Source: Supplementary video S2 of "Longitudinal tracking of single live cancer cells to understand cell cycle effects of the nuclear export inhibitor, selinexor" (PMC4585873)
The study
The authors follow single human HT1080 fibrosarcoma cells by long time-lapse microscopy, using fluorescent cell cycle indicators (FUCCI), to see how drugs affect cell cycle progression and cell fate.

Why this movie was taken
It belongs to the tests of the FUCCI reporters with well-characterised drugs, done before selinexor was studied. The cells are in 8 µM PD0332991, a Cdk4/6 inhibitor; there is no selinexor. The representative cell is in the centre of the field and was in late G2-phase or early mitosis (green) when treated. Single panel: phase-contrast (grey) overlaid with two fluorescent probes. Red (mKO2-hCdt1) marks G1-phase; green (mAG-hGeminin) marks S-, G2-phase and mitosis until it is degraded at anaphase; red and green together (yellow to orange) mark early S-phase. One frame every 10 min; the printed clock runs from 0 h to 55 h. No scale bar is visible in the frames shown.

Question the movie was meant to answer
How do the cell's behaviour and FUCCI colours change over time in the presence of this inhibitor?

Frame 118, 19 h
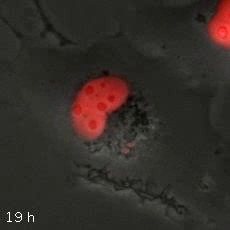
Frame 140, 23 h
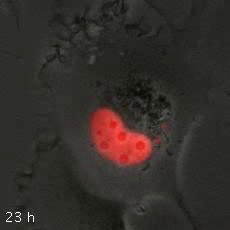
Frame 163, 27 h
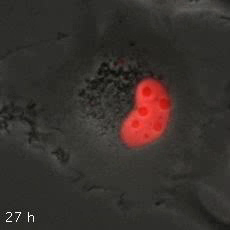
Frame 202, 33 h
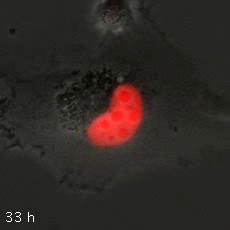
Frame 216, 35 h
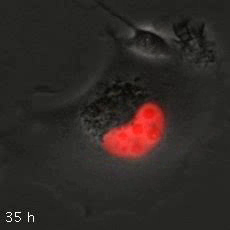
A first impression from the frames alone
The nuclear turns form two long, persistent runs with one reversal, and the later run continues for about a day. The earlier notes treat the turns as separate episodes. In sequence, the notch turns counterclockwise by roughly two thirds of a turn from about 17 to 29 h. It reverses once around 28-31 h, then turns clockwise by about 290 degrees to the end (angles judged by eye on the contact sheets). Apart from pauses, no large backward swing breaks the second run, and turning quickens in the last hours with no strong ruffle on the side the notch comes to face. Random reorientation toward new actin fronts should reverse more often. In other work, nuclei of cells on isotropic adhesive patterns can rotate persistently, driven by actomyosin flow or by dynein and microtubules. My guess is that the later run is this kind of internal rotation, freed from front-driven steering.

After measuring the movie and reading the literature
Slow nuclear turning in an arrested cancer cell
In one G1-arrested cancer cell the nucleus and the granules packed in its notch swing back and forth, then turn together most of a full circle clockwise over 26 hours, with no measured backward step in the last 15 hours; the cause is untested.

What drives this turning was not tested and cannot be from this movie: nothing labels actin, microtubules or the centrosome, nothing is perturbed, and no untreated cell is followed for as long. What can be tested is the motion itself, in one cell.

The nucleus really turns. The notch angle from the outline and a separate match of the nucleoli inside it trace the same curve, step by step (r = 0.98). So the nuclear body turns, and the notch is not merely moving round a still nucleus.

The first reader's totals are close, but the pattern is less simple than described. The angle goes clockwise 150 deg from 9 to 15 h, counter-clockwise 150 deg, clockwise 46 deg (19-21 h), counter-clockwise 227 deg to about 29 h, then clockwise 297 deg to the end. That is several reversals, not one. The last leg begins with ten hours of little more than drift. The striking part is the final 15.5 h: -252 deg, twenty clockwise steps, three zero, none backwards.

Is it internal rotation freed from steering by the front? Partly at best. The dark granules in the notch travel with the nucleus, so a unit turns; that it marks the centrosome/Golgi side is inference. Alignment of notch and migration was positive in all windows before 40 h and negative over f241-334 (cosine +0.58, then -0.35). Against this, they agreed again at f313-325, the background registration is only moderate, and whole-cell rotation is not excluded.

Persistence alone is weak evidence. A random walk with the cell's own early turning speed reaches 290 deg in 26 h more often than not. Only the lack of backswing is unusual, and only if directional memory is shorter than about two hours.

Among five other movies, one repeats a long one-way run: the Cdk1-inhibited cell of S5, whose budded nucleus turns 288 deg counter-clockwise with no backward step while the granules stay nearly in place. Hand and granule behaviour both differ from S2. The other PD0332991 cell reverses, the untreated cell rocks to and fro for only 16 h, and two selinexor cells could not be judged. No drug or cell-cycle effect can be claimed.

The paper measures colour and fate and does not mention rotation; Supplementary Fig. S1 and Fig. 5 were known by caption only. Nuclear rotation in motile fibroblasts is already in print (PMC2819424, seen only as a citation). I score this as a well-measured case of a known behaviour, of modest interest.

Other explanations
These overlap and do not sum to 1.
1. Temporally correlated random walk with no special motor state (about 50%; compatible with the above). Surrogates using early-phase angular speed give P=0.54-0.91 for a net turn >=290 deg in 26 h. Requiring backswing <=25 deg too gives P=0.007 at 40 min memory, 0.10 at 2 h, 0.42 at 6 h. The size is unremarkable; smoothness needs hours of memory. Against: late angular-velocity autocorrelation stays at about 0.15-0.45 over several hours. But it was computed without removing the mean and the window was chosen post hoc, so this is mild.
2. Front-driven steering throughout (about 25%). For: positive alignment in all four windows before f241, and again at f313-325. Against: disagreement at f247-307.
3. Dragging by neighbours or debris (about 10%). For: the faster phase begins at f241-256 as attached debris condenses and the cell rounds. Against: turning continues after the debris leaves the nucleus at f314-320.
4. Whole-cell rotation (about 20%). The outline is too faint to track, so not excluded.
5. Tracking or crop artefact (<3%). Texture and outline agree; surroundings do not turn with the nucleus on the sheets.
6. CDK4/6-inhibitor effect: no support; the second PD cell reverses and the clearest other case is under a CDK1 inhibitor.

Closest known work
Nearest opened: PMC3972233 (keyword passages only). Same: live nucleus-centrosome tracking in migrating cultured tumour cells. Differs: translation in glioma cells on patterns; one legend says the nucleus does not rotate.
Closer by title but NOT opened: PMC2819424, Levy and Holzbaur 2008, 'Dynein drives nuclear rotation during forward progression of motile fibroblasts', and Gerashchenko 2009, 'Dynein is a motor for nuclear rotation while vimentin IFs is a brake' (both seen in the reference list). Same: nuclear rotation in print. Duration and persistence could not be compared.
Actomyosin-driven rotation on isotropic patterns is recalled from memory only; searches 25, 28 and 35 did not retrieve it.
PMC6627020 (search opening only): HT1080 FUCCI nuclei in pores; shape, not rotation. Searches 30, 31, 36, 38 gave nothing closer.
Left as new: only the day-long frame-by-frame angle record in an arrested HT1080 cell.

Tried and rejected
Reading the whole 26 h as one uniform run: rejected, the first 10.5 h is near-stationary drift. One reversal only: rejected. Shared handedness: S2 late is clockwise, S5 counter-clockwise, so not supported. Cell path from the first background correlation: discarded for low correlation (0.28), redone with stricter masks and a closure test, still only moderately reliable. Selinexor movies as repeats: rejected, weak texture. S5 in hours: left in frames, because its printed clock (33 h at frame 403, about 5 min/frame) disagrees with the legend (10 min) and Fig. 1f (about 70 h). A guessed PMC id was an unrelated paper.

